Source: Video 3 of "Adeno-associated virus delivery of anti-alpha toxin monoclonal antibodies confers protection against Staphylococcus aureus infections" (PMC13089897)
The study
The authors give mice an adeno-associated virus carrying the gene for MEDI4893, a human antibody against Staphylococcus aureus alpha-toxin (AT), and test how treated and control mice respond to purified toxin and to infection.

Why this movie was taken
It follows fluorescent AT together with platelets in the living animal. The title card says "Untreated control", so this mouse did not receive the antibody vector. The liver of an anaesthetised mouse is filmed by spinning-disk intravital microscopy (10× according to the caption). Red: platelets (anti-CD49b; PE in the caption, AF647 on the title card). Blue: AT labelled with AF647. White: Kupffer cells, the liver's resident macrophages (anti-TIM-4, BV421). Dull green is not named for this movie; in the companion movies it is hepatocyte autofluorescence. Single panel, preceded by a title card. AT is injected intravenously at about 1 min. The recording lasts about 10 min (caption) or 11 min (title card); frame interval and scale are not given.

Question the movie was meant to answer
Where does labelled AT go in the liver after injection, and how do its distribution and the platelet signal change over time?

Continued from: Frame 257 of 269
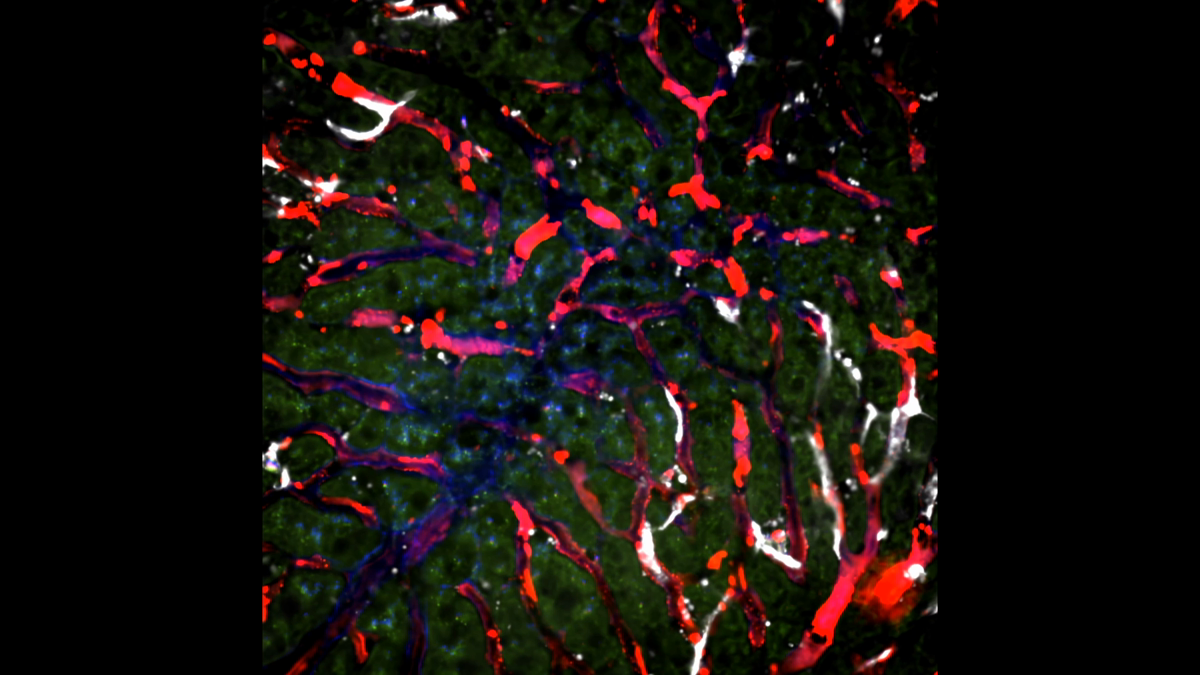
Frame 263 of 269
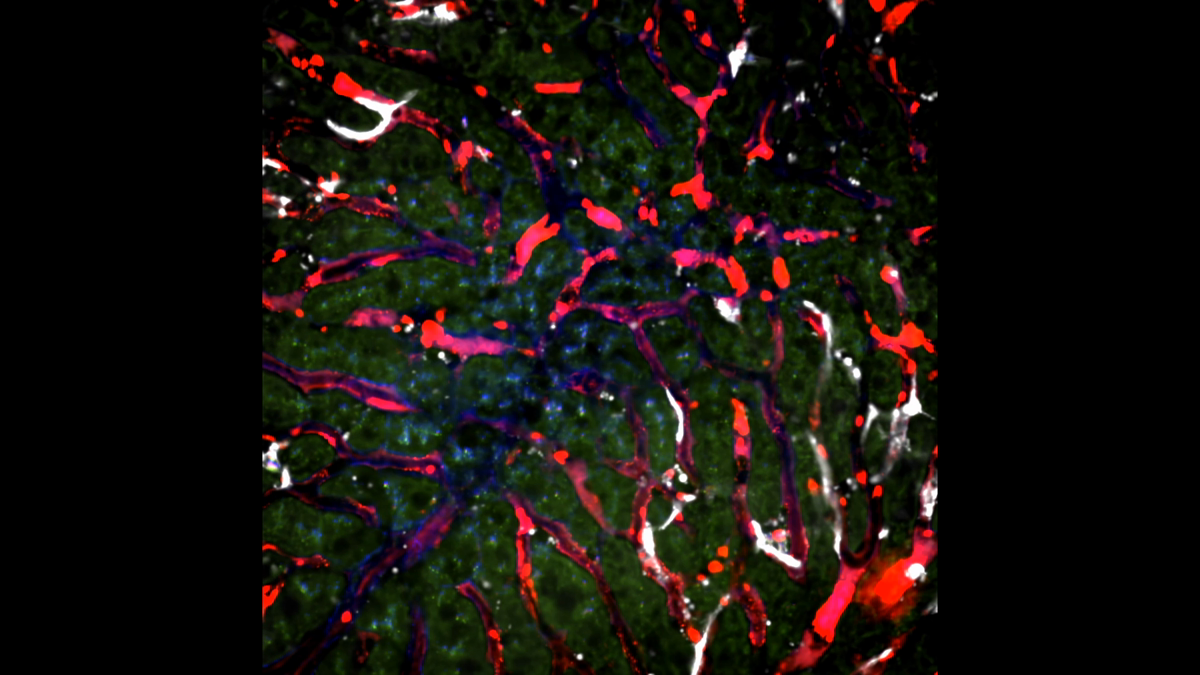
Sinusoids feeding or draining the edge focus have largely cleared of platelets while the plug itself holds. In the single new acquired image, the fork joining its main column loses its diffuse CD49b signal. It becomes a dark lumen with a few separate platelets, low in toxin signal and probably filled with unlabelled red cells; the column now ends abruptly there. The toxin-poor cloud persists, slightly dimmer, and the branched mass farther up thickens, consistent with continued accumulation.

In the sinusoid that held two clumps, the lower one is gone and dark, cell-sized gaps lie below the remaining clump, so the sealed plasma pocket I inferred was at best temporary. The long body above the centre rejoins its tail, and a compact body appears in a sinusoid nearby; whether it will stay is unknown.

The refilled plug-like patch and the body at the branched Kupffer cell's tip stay. Residual toxin still marks the wide vessel and many central lumens, without clear build-up in Kupffer cells.

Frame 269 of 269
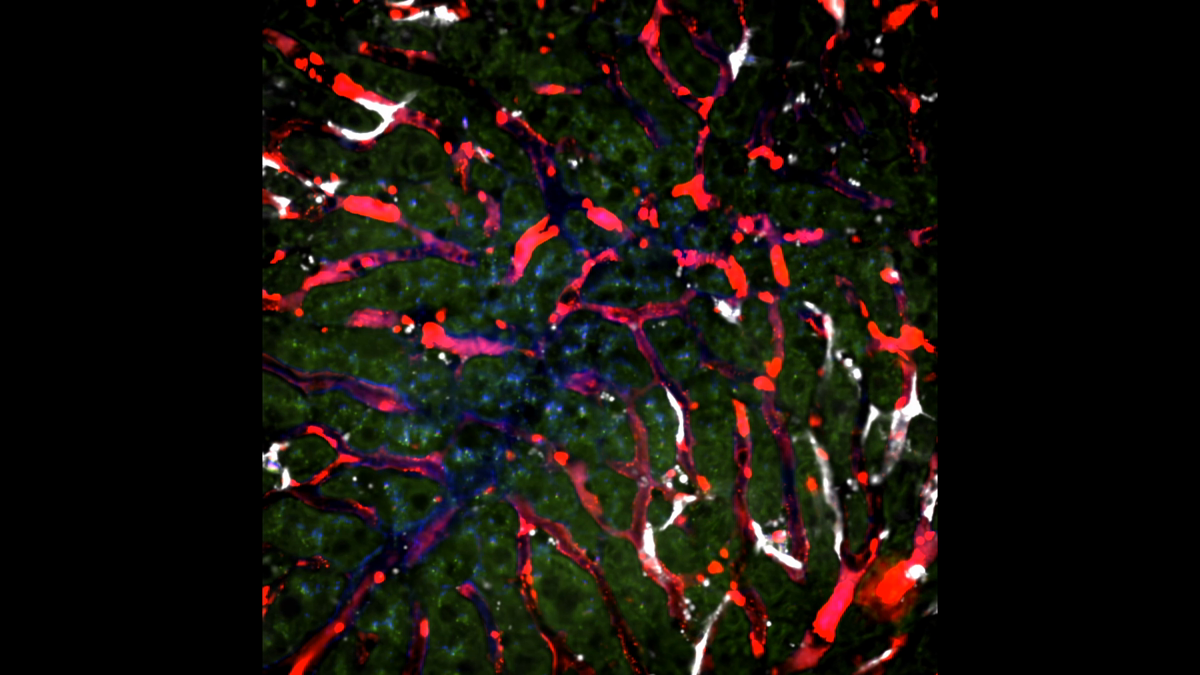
A new platelet mass has probably plugged another sinusoid and slowed blood in the vessel it joins. In the single new acquired image, a compact CD49b-positive body several platelets long fills the channel below the branched Kupffer cell, which held only loose platelets before. In the joining sinusoid, long flow-like streaks give way to rounded platelets and dark, cell-sized gaps, probably slowed unlabelled blood cells. Whether the mass stays is unknown, as the recording ends here.

The body at that cell's tip, the refilled patch and the edge focus hold, as does the recent compact body above the centre, now favouring lodging. New clumps gather at a branch point, while the wide vessel regains a long streak, consistent with continuing flow.

Across the recording, toxin filled the plasma and then left most outer sinusoids. It persisted in central lumens, in specks among central hepatocytes and in many platelet-containing segments, without clear build-up in most Kupffer cells. Platelet masses became larger and turned over, giving patchy, partly reversible obstruction. Toxin probably drives this, but without a toxin-free or antibody-treated liver here, causation is unproven.

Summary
Liver sinusoids carry plasma, blood cells and platelets past Kupffer cells. The recording is 24 distinct images, probably 25–30 s apart, so single platelets cannot be followed and "moving" is inferred. Before toxin, lumens were dark in its channel and platelets were abundant, some moving and some retained (121–138). Toxin filled the perfused network in one step at frame 139, just over 1 min in, then halved in outer sinusoids by the next image. By frame 175 (about 4 min) outer lumens were near background, while central lumens, specks among central hepatocytes and some platelet masses kept toxin. Early CD49b-positive columns were partly moving streams and often cleared. From about 4 to 6 min (175–199) long streaks became scarcer, larger compact bodies appeared, and a large focus formed at the field's edge. Until the end (frame 269, about 10–11 min) plugs lodged, split, cleared and refilled while other sinusoids still exchanged platelets, so obstruction was patchy and partly reversible. In other work alpha-toxin acts through ADAM10, and intravenous toxin causes microvascular platelet aggregation [PMC10688991]. That probably explains the aggregation, but the movie shows neither pore formation nor platelet activation.

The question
The movie answers this partly. Toxin first filled the plasma of nearly all visible sinusoids (138 to 147). It then left the outer ones but stayed where sinusoids converge, at about 40% of peak by 175 and a quarter at the end. Specks in the toxin channel among central hepatocytes rose roughly sevenfold on arrival and persisted or increased as plasma cleared, mostly away from autofluorescent granules, so tissue binding or uptake is likely. Most Kupffer cells showed no build-up, although their bright label could hide it; a thin TIM-4-positive process near the branched Kupffer cell stayed toxin-positive. Platelet signal changed from mostly separate cells and streaks to larger, longer-lasting masses (193, 239, 269). Many dense bodies held relatively little toxin, while diffuse tails held more. One patch regained toxin signal when it refilled late, which favours toxin bound to platelets or wall over trapped plasma. Focus changes, display saturation and the missing time scale prevent exact kinetics. This movie has no toxin-free or antibody-treated comparison; in the companion movies with unlabelled toxin, large platelet masses grew from under 1% to about 6% of the field in an untreated mouse and did not grow in an antibody-treated one.

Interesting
1. A ragged, toxin-poor platelet cloud extends beyond sinusoid width at the edge focus (199–269). It grew over two images, held its size, then dimmed slowly, while the column beside it gained toxin signal. It could be platelets escaping through damaged endothelium, or a deeper clot out of focus. Its persistence is clear, its cause uncertain. Z-stacks with an endothelial label and a large dextran would separate these.

2. A platelet body stays at the branched Kupffer cell's tip from frame 175 to the end while many others turn over. Kupffer cells may anchor aggregates; a review cites evidence that alpha-toxin can start platelet nucleation on them [PMC7527534]. I am confident of retention, but not of active capture, since a narrow lumen could also hold it. Kupffer-cell depletion or blocking platelet adhesion receptors such as GPIb would test this.

3. Toxin starts at similar levels in central and outer sinusoids but is retained almost only where they converge, in lumens and in hepatocyte specks. The pattern is clear; its cause is not. The centre is probably pericentral, as sinusoids converge on the central vein and Kupffer cells, known to be enriched periportally [PMC13171408], are sparse there. Binding, uptake or slow drainage may differ by zone. Glutamine synthetase staining for zonation and a labelled non-binding toxin would test this.

